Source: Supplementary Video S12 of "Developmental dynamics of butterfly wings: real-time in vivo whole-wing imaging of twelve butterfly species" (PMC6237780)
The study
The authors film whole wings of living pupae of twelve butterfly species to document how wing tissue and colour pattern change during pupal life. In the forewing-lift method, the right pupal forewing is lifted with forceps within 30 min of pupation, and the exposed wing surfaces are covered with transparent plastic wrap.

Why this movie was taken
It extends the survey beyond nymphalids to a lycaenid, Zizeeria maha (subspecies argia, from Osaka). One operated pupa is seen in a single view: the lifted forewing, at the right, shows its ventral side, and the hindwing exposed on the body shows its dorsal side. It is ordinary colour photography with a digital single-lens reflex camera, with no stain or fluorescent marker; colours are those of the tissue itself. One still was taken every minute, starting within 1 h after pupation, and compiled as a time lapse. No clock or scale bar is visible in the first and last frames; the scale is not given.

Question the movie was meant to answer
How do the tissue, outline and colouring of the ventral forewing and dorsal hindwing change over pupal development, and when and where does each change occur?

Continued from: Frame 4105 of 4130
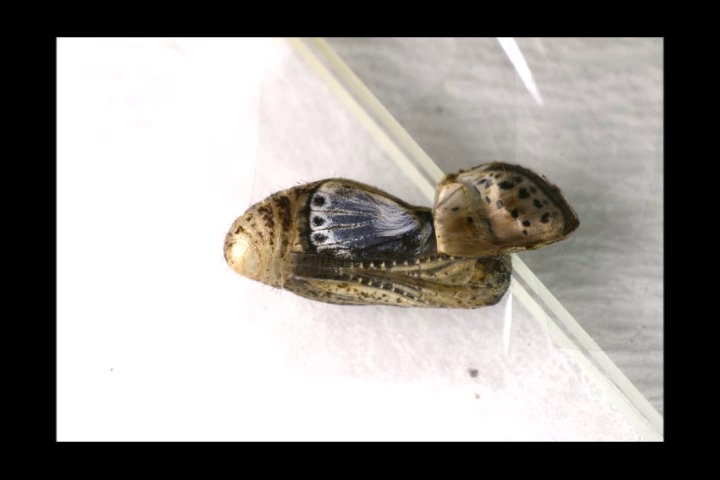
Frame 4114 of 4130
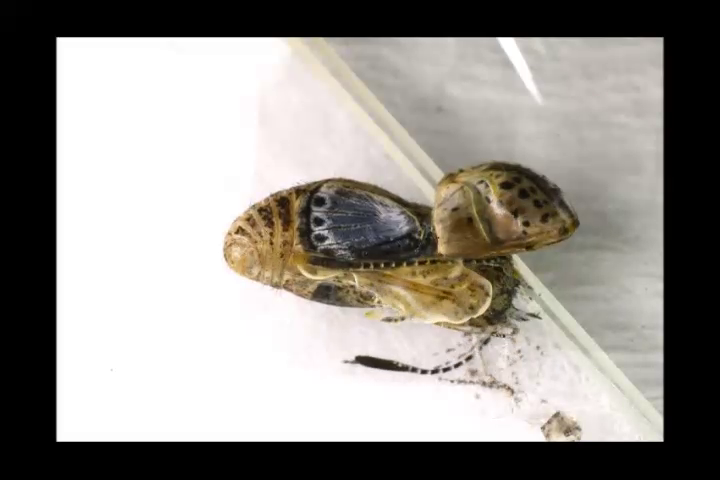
The adult has begun eclosion: within a few frames its pupal case breaks open ventrally, a flecked fragment of it lies cast off beyond the head, and one antenna swings free, still attached at the head, then straightens to show its dark club. The antenna that comes free is the far one; the near one stays beside the hindwing. In other moths and butterflies, eclosion hormone and ecdysis-triggering hormone start the movements, and swallowed air and abdominal contractions raise the pressure that splits the case.

A flecked, translucent yellow sheet bulges ventrally at frame 4107, then turns paler with a lobed rim by frame 4114. The flecks suggest pupal appendage case lifted off over yellow fluid. Yellow edges also appear on the forewing and hindwing base, whose silver dulls, so fluid is probably spreading under the wrap. It could be moulting fluid or leaked hemolymph. Dark specks near the head are probably shed scales.

Neither exposed wing leaves its case or expands, so emergence is partial, perhaps hindered by the wrap and displaced forewing. Another forewing-lifted pupa of this species likewise freed an antenna while its wings stayed folded in place.

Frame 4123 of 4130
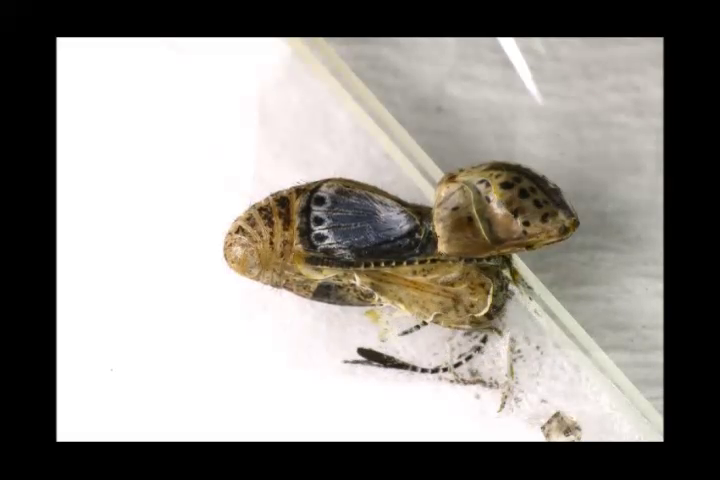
The adult keeps struggling to emerge, but only its appendages move, so eclosion has stalled. A short, banded tip beside the opened ventral case now extends farther out, probably a leg tarsus pushing against the wrap. The freed antenna shifts and flexes only slightly, and a pale strand newly extends from the head, perhaps another leg or a streak of fluid. The small movements suggest that nerve and muscle still work.

The flecked sheet flattens against the body: its pale, lobed rim narrows and it browns, as if fluid beneath it is draining or drying, while yellow traces appear on the wrap near the leg. This supports the view that it is loosened appendage case over fluid, though moulting fluid and hemolymph remain indistinguishable.

Both wings and the abdomen hold their positions. In normal eclosion, the adult crawls out before pumping hemolymph into its wings; here the body remains within its case, so expansion has not begun.

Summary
Each pupal wing is a double epithelial sheet whose cells secrete pupal cuticle, then detach from it and build adult scales. One frame per minute would give about 69 hours, but most butterflies spend about 10,000 minutes as pupae, and this species takes about 76 hours to join its wing sheets (PMC8320941), so each frame probably spans more than a minute and frame numbers are safer times. The hindwing extended by about frame 12, and cuticular flecks tanned on the body and forewing, with most tanning done by frame 265. The hindwing's tissue edge was visible inside its fixed case by about frame 700, stepped outward at 1317–1400, probably as the two sheets met, and the blade turned opaque cream by 2440, consistent with scale outgrowth. The eye reddened by 2701 and the antennal clubs coloured from about 2960. The hindwing border darkened from about 3655 and the spots, faintly visible by about 3520, from about 3710, followed by the blade through 3965. The hindwing became silvery blue by 4078, and the forewing paled by 4105, probably as air replaced fluid. At about 4107 the ventral case broke open and an antenna came free, but emergence was only partial and neither wing had expanded in the last frames.

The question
The movie answers this clearly for the dorsal hindwing and partly for the ventral forewing. The hindwing's outline changes early (frames 1–37); its tissue edge then emerges (by 700), holds and moves outward to a lasting margin (1317–1400), the blade turns opaque (1657–2440), and colour appears late: border and spots (3655–3802), basal and edge darkening that reaches the centre (3809–3965), then silvery blue (by 4078). The forewing case barely changes. A green strip inside its margin comes and goes (about 1050–1540), but flecks, glare and fluid hide most early tissue; distal spots appear by 3772, blacken by 3817 and stand on pale ground by 4105. Uncertain frame intervals, one operated animal and unresolved scales limit timing, generality and mechanism. Adult wing expansion is not shown.

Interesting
First, the hindwing melanizes its border and then its spots before the surrounding blade, while pale surrounds persist. Groups of scale cells may switch on melanin enzymes at different times. The order is clear, its cause only probable; staged staining or in situ hybridization for tyrosine hydroxylase, Dopa decarboxylase and yellow would test it.

Second, the blue strengthens in two steps, with melanization and then with sudden silvering. Melanin may supply the absorbing background and air the refractive contrast. I am moderately confident, though detaching cuticle could also brighten the wing. Electron microscopy and reflectance spectra of scales wetted and dried before and after silvering would separate these.

Third, the exposed hindwing cuticle stays almost untanned while the forewing and body fleck. Its epidermis probably carries a covered-surface programme fixed before exposure. The difference is clear, but its cause is a guess; comparing laccase and melanin-gene expression in lifted and intact wings, and exposing hindwings at several times, would test it.

